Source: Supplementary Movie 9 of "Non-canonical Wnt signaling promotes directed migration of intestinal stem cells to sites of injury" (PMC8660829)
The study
The authors image live, explanted intestines of adult female flies and test how ISCs behave after gut damage (oral Ecc15 bacteria or laser), using RNAi, overexpression and inhibitors.

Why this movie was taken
Identity is unsure. The list gives Movie 9 as LifeAct-GFP in ISCs, Ecc15 infection, Cytochalasin B, 33 x 39 µm, no tracks. This file is square, with coloured tracks and diffuse signal. The next entry, Movie 10, fits better: cytoplasmic GFP and Arp3 RNAi (Arp3 is part of an actin-nucleating complex) in ISCs for four days, 16 h Ecc15, 81 x 81 µm. Other tracked movies in the set are possible. Single grey panel; bright cells express the marker. Coloured dots and trails are added tracks, placed at the protrusion edge or, without a protrusion, the most distal cell cortex. Frames every 10 min; clock (h:min:s) runs 00:00:00 to 02:30:00. No scale bar.

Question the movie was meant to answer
How do the shape, edges and position of the labelled cells behave over 2.5 h under this condition?

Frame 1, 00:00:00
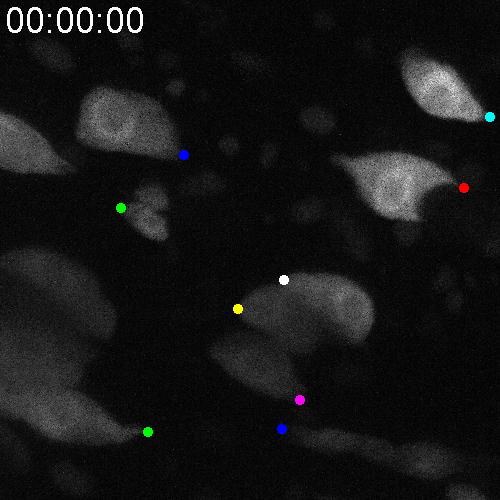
Intestinal stem cells sit singly or in small groups at the base of the fly midgut epithelium, wedged between large enterocytes and resting on basement membrane over visceral muscle. The dark space between the marked cells is therefore mostly unlabelled tissue, not emptiness. Stem cells normally divide to replace lost enterocytes and enteroendocrine cells. After damage such as Ecc15 infection they divide more, and in this study the question is whether they also extend protrusions and move. Branched actin nucleated by Arp2/3 sustains broad protrusions in other fly cells (PMC9201722), so an Arp3 knockdown would test whether cells can still advance their edges. But another tracked recording in this set fits the Arp3 entry, so the condition here, and even whether every marked cell is a stem cell or an enteroblast, stays open.

The marker fills the cell bodies and dims over the nuclei without outlining the cortex, which suits cytoplasmic GFP better than LifeAct. The cells are already polarised: several are spindle-shaped with one or two short, tapered ends, and one has a concave flank probably moulded by an unlabelled or dim neighbour. The faint long structure near the bottom is a row of about three swellings joined end to end, probably a small chain of cells, though one beaded cell is possible. Two small bodies touch, perhaps recent daughters or lobes of one cell. Larger, dimmer cells may be enteroblasts that retain the marker, or may lie out of focus. A single frame cannot distinguish active protrusions from static shape.

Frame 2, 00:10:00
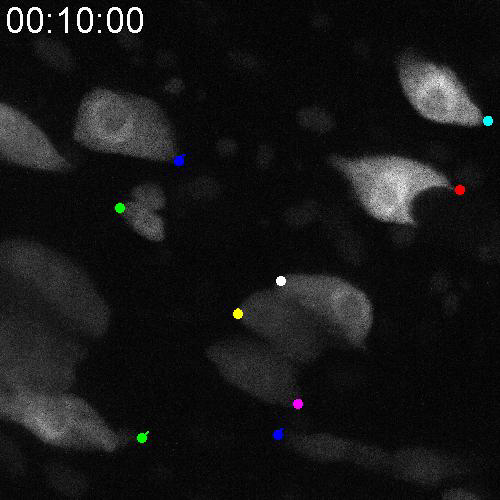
Over these ten minutes the stem cells mostly hold their shape and place, and the tissue carrying them moves slightly. Most tracked tips and the faint cells between them shift a short way in a similar direction, while the large cells on the left also ride upward. That is better explained by the explant settling, or by visceral muscle deforming it, than by stem cells crawling. The short trails are therefore not yet evidence of migration.

The nuclei stand out more sharply in several cells, so the focal plane has probably shifted too. That limits two possible local changes. The concave cell's hollow looks deeper, with a sharper lower horn, perhaps because its unlabelled neighbour presses in or the cell wraps around it. The lower-left spindle cell ends more bluntly, with only a faint process reaching its tracked tip, which could be slight withdrawal or a process leaving focus. No cell clearly extends a new protrusion or divides, and the two small bodies stay in contact.

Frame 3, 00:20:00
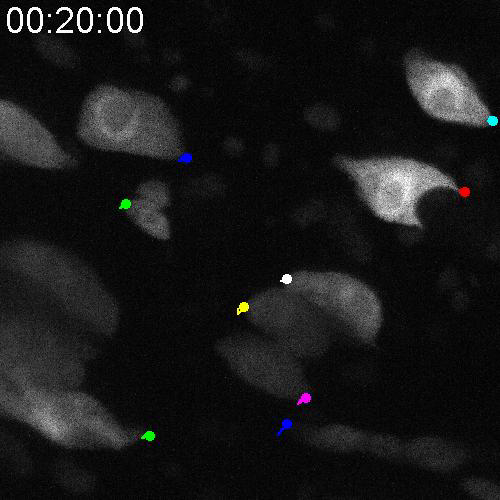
The explant has moved again and carried the stem cells with it. Every tracked edge shifts mainly to the right, as do the faint, untracked bodies between them. Several tips retrace the short trails left in the first interval. Crawling cells would be unlikely to reverse together like this, so passive tissue movement, perhaps from relaxing visceral muscle or settling, remains the better explanation. The shift is larger around the faint chain of cells, which also rises, than among the upper cells, suggesting that the tissue also shears or tilts slightly.

Within that movement, the cells largely keep their shapes. The concave cell retains its two horns around the dark space; its nucleus is clearer while the crescent cell's nucleus fades, which fits a tilt through the focal plane. Slight sharpening of the horns is therefore not clear evidence of active extension. The lower-left spindle cell still has a faint process reaching its tracked tip, which weakens my earlier suggestion of withdrawal. The two small bodies stay together.

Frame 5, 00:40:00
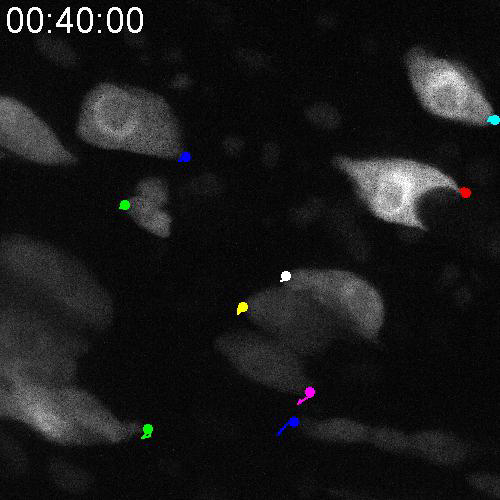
The explant keeps deforming unevenly, and most stem cells ride along without relocating. The lower half of the tissue moves upward, carrying the lower-left spindle cell, the dim cells beside it and the faint chain of cells, while the upper cells barely move. This supports shear or tilt, perhaps from visceral muscle, and the shared rightward shift has largely ended.

Against this drift, the concave cell gives the best hint of local activity. Its lower horn lengthens slightly, by about 0.3 µm in each ten-minute step if the field is 81 µm wide, while its nucleus and opposite tip stay almost still. The cell may be extending along its neighbour, but the change is small, and that neighbour's pressure or a tilt could also draw out the horn.

The chain's tracked end moves toward the bodies behind it, which mainly rise with the tissue. That end may be shortening, or its dim tip may be leaving focus. The two small bodies remain joined, but the cleft between them becomes shallower, and no cell divides.

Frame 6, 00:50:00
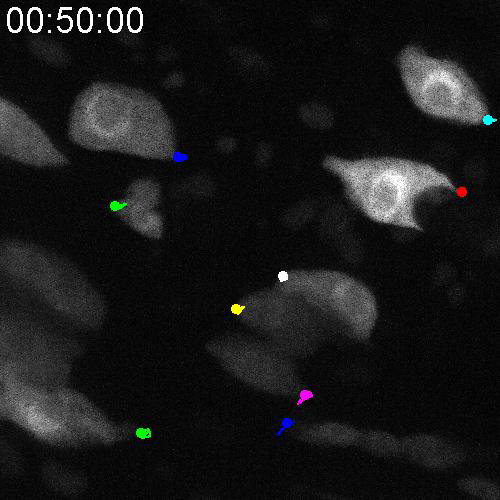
The explant now slides back leftward, reversing the earlier rightward shift, and the stem cells ride with it. Nuclei, tracked edges and faint bodies between the cells all move that way, while the lower cells also sink slightly. This back-and-forth again favours tissue deformation, perhaps from visceral muscle, over crawling.

The concave cell shows the one clearer local change. Its end opposite the hollow moves about twice as far as its nucleus and becomes a brighter, blunt, knob-like process, while both horns lag behind the nucleus. The cell therefore elongates by about 1.6 µm end to end, if the field is 81 µm wide. Cytoplasm may be pushing into a short protrusion, or the tissue may be stretching the cell between its contacts; deeper faint bodies also sharpen beneath it, so a process tilting into focus could look similar. The dim signal in the hollow, already faintly present, is a little stronger, so the neighbour may not be wholly unlabelled, or part of this cell may lie there out of focus.

The chain of cells moves with its tracked end, so its possible shortening does not continue. The small bodies remain joined.

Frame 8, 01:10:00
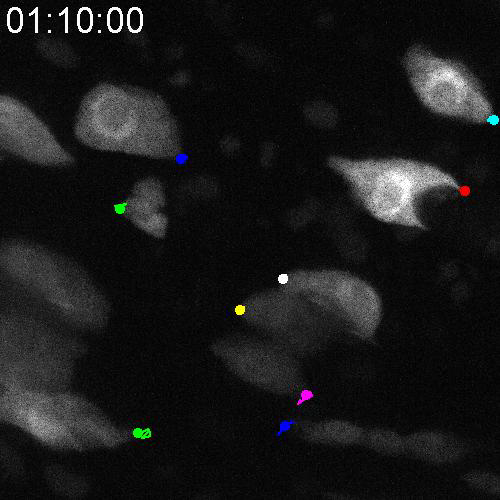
The explant shifts back to the right and then nearly stops, carrying the stem cells with it; most of the movement falls in the first ten minutes. Nuclei, cell bodies and faint background cells move together, the lower-left cells least, so the to-and-fro still looks like tissue deformation rather than migration.

The lower-left spindle cell is the best exception. Its body moves slightly right with the tissue, yet its tracked tip steps left, and by 01:10 the faint process between them is shorter. The cell is probably withdrawing this process, revising my earlier doubt, although a thin tip leaving focus could look similar.

The concave cell keeps most of the extra length it gained. Its horns and blunt process hold nearly the same distance from its nucleus, but the process looks dimmer and more tapered and lengthens no further. This is a held extension or a held stretch, not an advancing protrusion. The chain's tracked end lags behind its bodies, but its signal is too weak to establish extension. The small bodies stay joined, and no cell divides.

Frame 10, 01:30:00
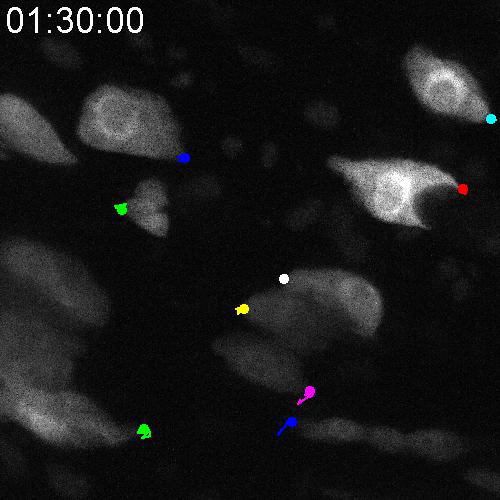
Most stem cells stay where they are, and their tips make only small adjustments of mixed direction. The tissue on the left and centre edges slightly rightward, carrying cell bodies and tracked edges together, while the two bright cells on the right barely move, so the explant is still deforming unevenly. The untracked spindle cell at the left edge advances a little more than its upper-left neighbour, and the gap between them narrows slightly.

The lower-left spindle cell's tracked tip moves back outward over both ten-minute steps, farther than its body, and a faint process again reaches toward it. My earlier reading of withdrawal now looks wrong as a lasting event: the tip probably fluctuates, or passes in and out of focus. The chain's tracked end moves toward its bodies by more than they shift, reversing its earlier lag. That suggests modest shortening, though its dim tip makes this uncertain.

The concave cell keeps both horns, its blunt process and its added length. The two small bodies still touch, and the cleft between them is essentially unchanged. Weak, fluctuating edges would fit impaired protrusion, but neither the condition nor a matched control is established here.

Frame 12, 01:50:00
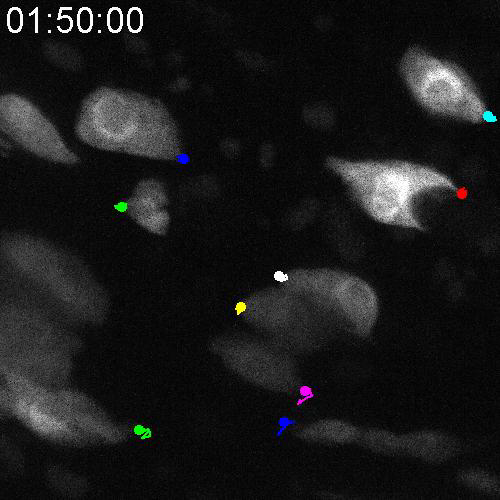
The tissue slips leftward again over both ten-minute steps, most in the centre and at the right. The crescent cell and the chain of cells move most, while the upper-left and lower-left bodies hardly shift, so this is still uneven explant deformation. The tracked tips do not simply follow. The chain's end moves left farther than its bodies, undoing the earlier shortening, and the lower-left spindle cell's tip moves back toward a nearly still body, so its process shortens again as it had by 01:10. Both changes fit tips that fluctuate, or dim tips drifting through focus.

The concave cell changes more locally. Its nucleus appears to sink away from the upper edge while brighter cytoplasm occupies the space above it, and the blunt process and lower horn nearly hold their places. The nucleus may be repositioning inside an anchored cell, but its outline also blurs, so a tilt through focus could produce the same view. Over both steps, the tracked upper horn dips toward the hollow, slightly narrowing its mouth. The horn may be bending around the neighbour, or following that neighbour as it shifts; neither is clear protrusive growth.

The small bodies stay joined across a shallow cleft, with no sign of separating. The left-edge spindle cell edges nearer its upper-left neighbour. No cell divides.

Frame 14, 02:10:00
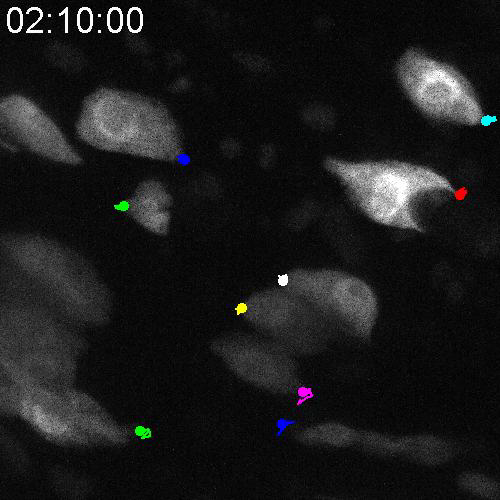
The explant now squeezes slightly rather than sliding as one. Stem cells on the left edge rightward, while the two bright right-hand cells shift leftward and the upper one also sinks. Opposite movements shared by whole groups are better explained by local tissue contraction or tilt, perhaps from visceral muscle, than by cells crawling toward each other. The left-edge spindle cell again closes on its upper-left neighbour, by about 0.5 µm if the field is 81 µm wide, which fits this squeeze but could include its own advance.

The concave cell keeps its blunt process and both horns as it moves. Its upper horn stops dipping and its nucleus sinks no further, while the nuclear outline stays blurred, so the earlier change gives little support for sustained bending or nuclear repositioning.

The crescent cell's tracked upper edge moves toward its body, mainly after 02:00, although its far end barely moves. This may be slight withdrawal, but the edge is dim and the change small. The chain's tracked end shifts away and partly returns, mostly along with its bodies, which looks like tissue movement plus fluctuation. No cell divides.

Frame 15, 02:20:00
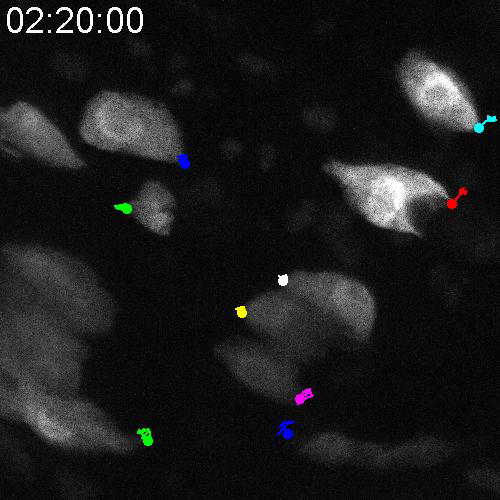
The explant keeps squeezing and now sinks as well. Left-hand cells edge right and down, the right-hand tips move left and down, and the lower-left spindle cell, the dim cells near it and the faint chain drop most. The chain also bows, its middle sagging between its ends. Such convergent movement and bending again suggest deforming tissue, perhaps pulled by visceral muscle, rather than crawling.

The two bright right-hand cells show the largest tip steps. The upper cell's tip moves farther than its nucleus but stays at a similar distance from it, so the cell appears to turn more upright rather than retract. The concave cell's upper horn moves the same way, well ahead of its nucleus, and narrows the hollow's mouth, while the lower horn and blunt process roughly follow the body. Because both tips move alike, local tissue compression or rotation probably bends the horn, though slight active retraction remains possible. Dim signal in the hollow also looks stronger here as the mouth narrows.

The crescent cell's tracked upper edge holds still, so the possible withdrawal has not continued. The chain blurs, probably partly leaving focus. No cell divides.

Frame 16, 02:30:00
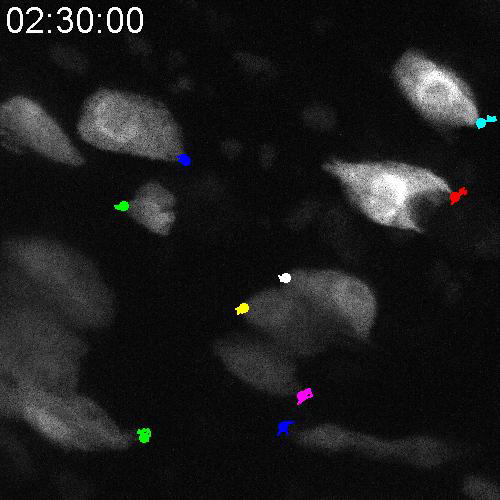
The tissue rebounds from the downward part of the last deformation, and the stem cells rise with it. The chain of cells rises and straightens again, and the lower-left spindle cell recovers part of its drop, while the rightward shift of the left-hand cells mostly remains. The two bright right-hand cells also rise: the upper cell's tip and nucleus move similarly, and the concave cell's tracked horn recovers most of its drop while its blunt process moves least, so that cell seems to pivot near the process. This reversal supports passive bending or rotation at 02:20 and weakens the alternative of active retraction. The chain sharpens again, which fits a return toward focus more than growth.

Over 2.5 h, the tracked edges fluctuate within short, compact trails, and no cell divides. Two slow changes stand out against that. The concave cell remains longer than at the start, holding the stretch or short extension gained around 00:50. The untracked spindle cell at the left edge has steadily closed on its upper-left neighbour, narrowing their gap from about 4.2 to 1.7 µm if the field is 81 µm wide; it also turned, and it is cut by the field, so crawling cannot be told from tissue squeeze. The two small bodies stay joined, with their cleft now shallow. Weak protrusion fits impaired motility, but the condition is not secure and the movie alone cannot establish the cause.

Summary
Intestinal stem cells sit basally among larger, unlabelled enterocytes, above basement membrane and visceral muscle. After damage they divide more, and this study asks whether they also protrude and move. Here the marked cells begin polarised and stay so. From 00:00 to 02:30 most of their displacement is shared with neighbours. The tissue shifts right by 00:20, left at 00:50, right again by 01:10 and left by 01:50, then squeezes and partly rebounds from 02:10 to 02:30. Tissue settling or visceral muscle probably drives this.

Local edge changes are small. The lower-left spindle cell's thin process shortens by 01:10, reappears by 01:30 and shortens again by 01:50. The right-hand tips shift most at 02:20, largely with their bodies. Two changes last. The concave cell's lower horn lengthens slightly by 00:40, its opposite end forms a blunt process around 00:50, and the cell then stays about 1.5 µm longer, without advancing further. The untracked left-edge spindle cell slowly closes on its upper-left neighbour. I saw no division.

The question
Partly answered; lengths assume an 81 µm field. Shape: the cells remain spindle-shaped, concave or crescent-shaped throughout (compare 00:00, 01:10 and 02:30), with modest elongation of the concave cell. Edges: tracked tips fluctuate without steady advance. Position: tracked trails are compact, and the largest net tracked-tip shifts, in the two bright right-hand cells, are about 2 µm, much of it shared with the bodies. The largest relative movement is untracked: the left-edge cell's gap to its neighbour narrows from about 4.2 to 1.7 µm, with its tip advancing about 2 µm past that neighbour's frame of reference. It also turns and is cut by the field, so crawling is not established. For comparison, the Klar RNAi recording (Movie 11), whose entry says protrusion persists, has tips ending 3 to 8 µm from their start. The movie cannot say why motility is low. Another tracked recording, supplied as Movie 10, fits the Arp3 entry and also has mostly short trails, so this one may be a different condition or even a different labelled cell type. There is no matched control, and ten-minute intervals in one displayed view would miss rapid or out-of-plane protrusions.

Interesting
1. The concave cell keeps a hollow for 2.5 h, and dim marker slowly builds up inside it. It probably adheres to, or partly wraps, a dim neighbour, or part of the cell lies there at another depth. The hollow is clear; its cause is uncertain. Membrane and E-cadherin imaging in 3D, with Prospero and Notch-reporter staining, would identify the neighbour, and laser ablation of it would test whether it shapes the hollow.

2. The two small bodies stay joined, and their cleft shallows: most of the change comes by 00:40, and it continues slowly to 02:30. They could be recent daughters settling together, or lobes of one cell. Confidence is low because focus and brightness change. Nuclear and membrane markers with z-stacks would decide.

3. The faint beaded row near the bottom looks like about three bodies joined end to end, and it bows at 02:20 and straightens by 02:30. It may be a small nest of related cells bent by the tissue, or one beaded cell. Nuclear and membrane markers would tell. Its dim nuclei cannot be resolved; elsewhere, nuclei dimmer than cytoplasm match the recording listed as cytoplasmic GFP in Movie 10, so they do not argue against that marker.

